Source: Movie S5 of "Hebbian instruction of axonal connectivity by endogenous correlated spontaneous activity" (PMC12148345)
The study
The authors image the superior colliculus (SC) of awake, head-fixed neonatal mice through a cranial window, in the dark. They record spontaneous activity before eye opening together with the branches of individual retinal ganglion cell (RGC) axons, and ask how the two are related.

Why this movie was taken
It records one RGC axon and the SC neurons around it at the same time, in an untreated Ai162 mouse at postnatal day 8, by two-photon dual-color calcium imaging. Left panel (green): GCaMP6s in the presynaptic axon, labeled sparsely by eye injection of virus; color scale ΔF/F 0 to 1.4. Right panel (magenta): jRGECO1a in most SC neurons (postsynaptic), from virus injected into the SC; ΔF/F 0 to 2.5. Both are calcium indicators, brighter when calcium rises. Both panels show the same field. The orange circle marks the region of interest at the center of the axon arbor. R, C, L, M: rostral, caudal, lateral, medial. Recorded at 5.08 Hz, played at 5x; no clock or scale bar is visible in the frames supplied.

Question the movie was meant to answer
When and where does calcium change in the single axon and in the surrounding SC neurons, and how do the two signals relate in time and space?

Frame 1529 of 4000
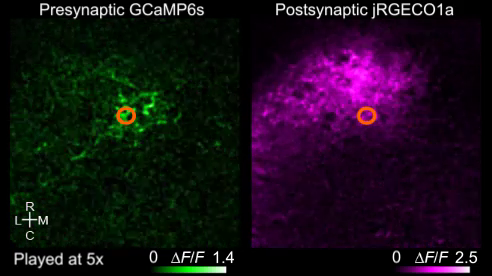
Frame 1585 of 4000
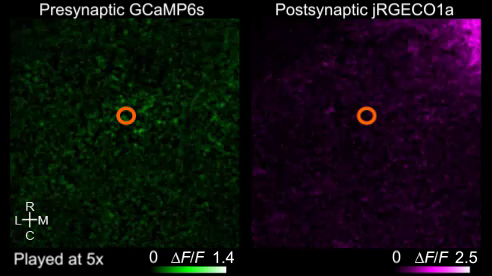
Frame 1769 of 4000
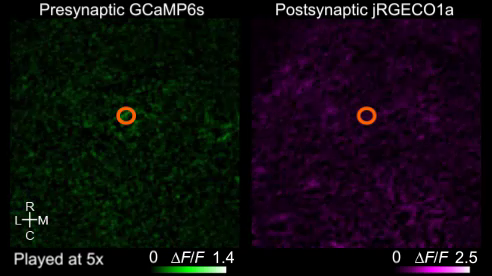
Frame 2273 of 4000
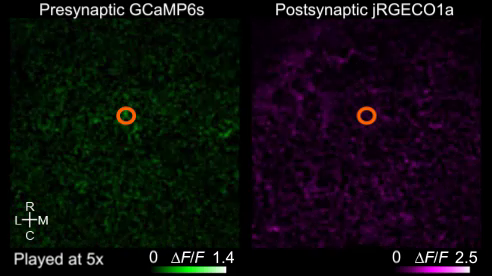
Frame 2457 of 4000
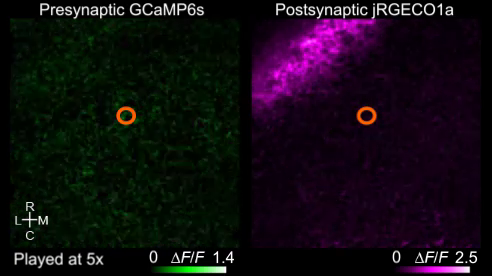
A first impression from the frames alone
Sister branches share each burst but meet different postsynaptic activity, and in wave four the branch fires before its SC neighbours. The caudolateral branch lights with the arbor in all four waves. Its SC neighbours were strongly active in wave one, about half as active as those on the medial side in waves two and three, and active 3-4 s after the branch in wave four (3417-3422 show the branch lit in the weakly active gap). One axon's branches therefore get different pre/post matching, set by wave path. This could be the raw signal for branch-by-branch selection; any effect on branch survival is inference.

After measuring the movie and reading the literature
One axon leads some neighbours, trails others
In one of four spontaneous waves crossing the young midbrain, the lateral and rostral branches of a single retinal axon lit up about 2 seconds before the neurons around them while its medial branches lit up about 4 seconds after theirs, because the wave reached different parts of the branching at different times.

First, what is missing. This is one axon and four waves, at 1.38 s sampling; no trace shows that the caudolateral branch belongs to it; no branch was followed over hours; no other movie records postsynaptic neurons.

What is seen. In one of four waves, different parts of the arbor stood in opposite order to their SC neighbours. In wave four the caudolateral and rostral branches rose about 2 s before local SC activity, the centre was simultaneous, and the medial branches rose 4 s after theirs. These signs survive dropping every second frame; the lateral branch's lead does not. Three of eight regions led by more than one sample in wave four, against none of 24 region-waves earlier. The first reader's 3-4 s is too long, and the lead is not special to the caudolateral branch, whose distal half is the weaker case.

The shared burst is only partly confirmed. The caudolateral branch brightens in four of four waves, but rises within about 1 s of the centre in three of four (distal) or two of four (proximal). It is 4 s late in wave one, and the proximal part 3.3 s late in wave three. Motion and low signal are likely reasons, but this counts against a clean shared burst. Local SC activity there was about half the medial level in wave two and lower in wave three.

What is inferred. The simplest cause is geometry: one burst enters the arbor while the wave takes 5-12 s to pass the tissue around it. Zero-lag contours lie at or near the centre in four of four waves, and early and late sides differ between waves. The slower green sensor cannot create opposite lags in one wave. No manipulation tested this cause.

Elsewhere, axon regions fired more nearly together than local waves arrived in 7 of 8 bursts in three movies, but a branch lead appeared in none of the well-measured regions; red there is presynaptic.

The source paper already makes the main point: synchrony varies across one arbor, distal terminals differ, and postsynaptic correlation relates to branch addition and loss; MK-801 removes the branch relation to retinal waves. Its measures are zero-lag; I found no signed order per branch. I could not open the fig. S4 image. Order-blind burst rules are already published. What is left as new is the sign of the lag per region within a wave, seen clearly once. Any role in branch survival is untested.

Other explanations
1. CL branch is another axon (about 15%). Against identity: whole-movie correlation with the centre is 0.67/0.52 but 0.09/-0.10 in quiet periods, and CL rises late in W1. For identity: it points into the arbor and rises within 1.0 s of the centre in W2 and W4, while outside processes differ by up to 14.6 s. The rostral region leads too, so the W4 result does not rest on CL alone.
2. Kinetics (about 5%). GCaMP6s is slower (established knowledge), so it hides leads; it cannot give +2.1 and -4.0 s in one wave. It does make part of every trailing lag uncertain, and I did not deconvolve.
3. Bleed-through or haze (about 5%). Haze affects the rostral ROI in W3; bleed-through would not put green before red.
4. Motion or sampling (about 10% that the W4 lead is not real for CL and rostral; higher for its exact size). Frame 3417 is streaked and CL distal red is already 0.15 there. Half-rate subsampling keeps CL and rostral but loses lateral.
5. The axon drives those SC neighbours with 2 s delay (under 3%): too slow for a synapse.

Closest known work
Nearest: PMC12148345 (opened; source). Same: pre/post synchrony differs across one arbor, and this relates to branch fate over 6-7 axons. Left as new: only the sign and size of lag per region within a single wave.
PMC2790088 (opened): thalamic model of order-blind burst plasticity over about 1 s, crediting Butts et al. 2007. Same timescale; no arbor.
PMC2782179 (opened): retinocollicular model; refinement depends on correlation structure and not on spike-timing rules. No measured lags.
PMC10101647 (opened): tadpole axons driven in or out of synchrony change branching; whole axons, imposed timing.

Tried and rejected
Intermediate frames for finer timing: not decoded. Lags without background subtraction agree for W4 but not for CL in W1 and W3, so CL timing in those waves is not relied on. Half-rate subsampling: CL and rostral leads survive, lateral lead fails, and W2 caudal jumps from -0.3 to -13.5 s in one phase because an earlier wave is picked up. Quiet-period correlation as proof of identity: near zero. Search for branch lead in S2, S6, S9: none well measured. Small W2 medial lead (+0.8 s) is under one sample and not counted. Ten literature searches returned no signed lag between sister branches, but only titles and openings were seen for most hits.

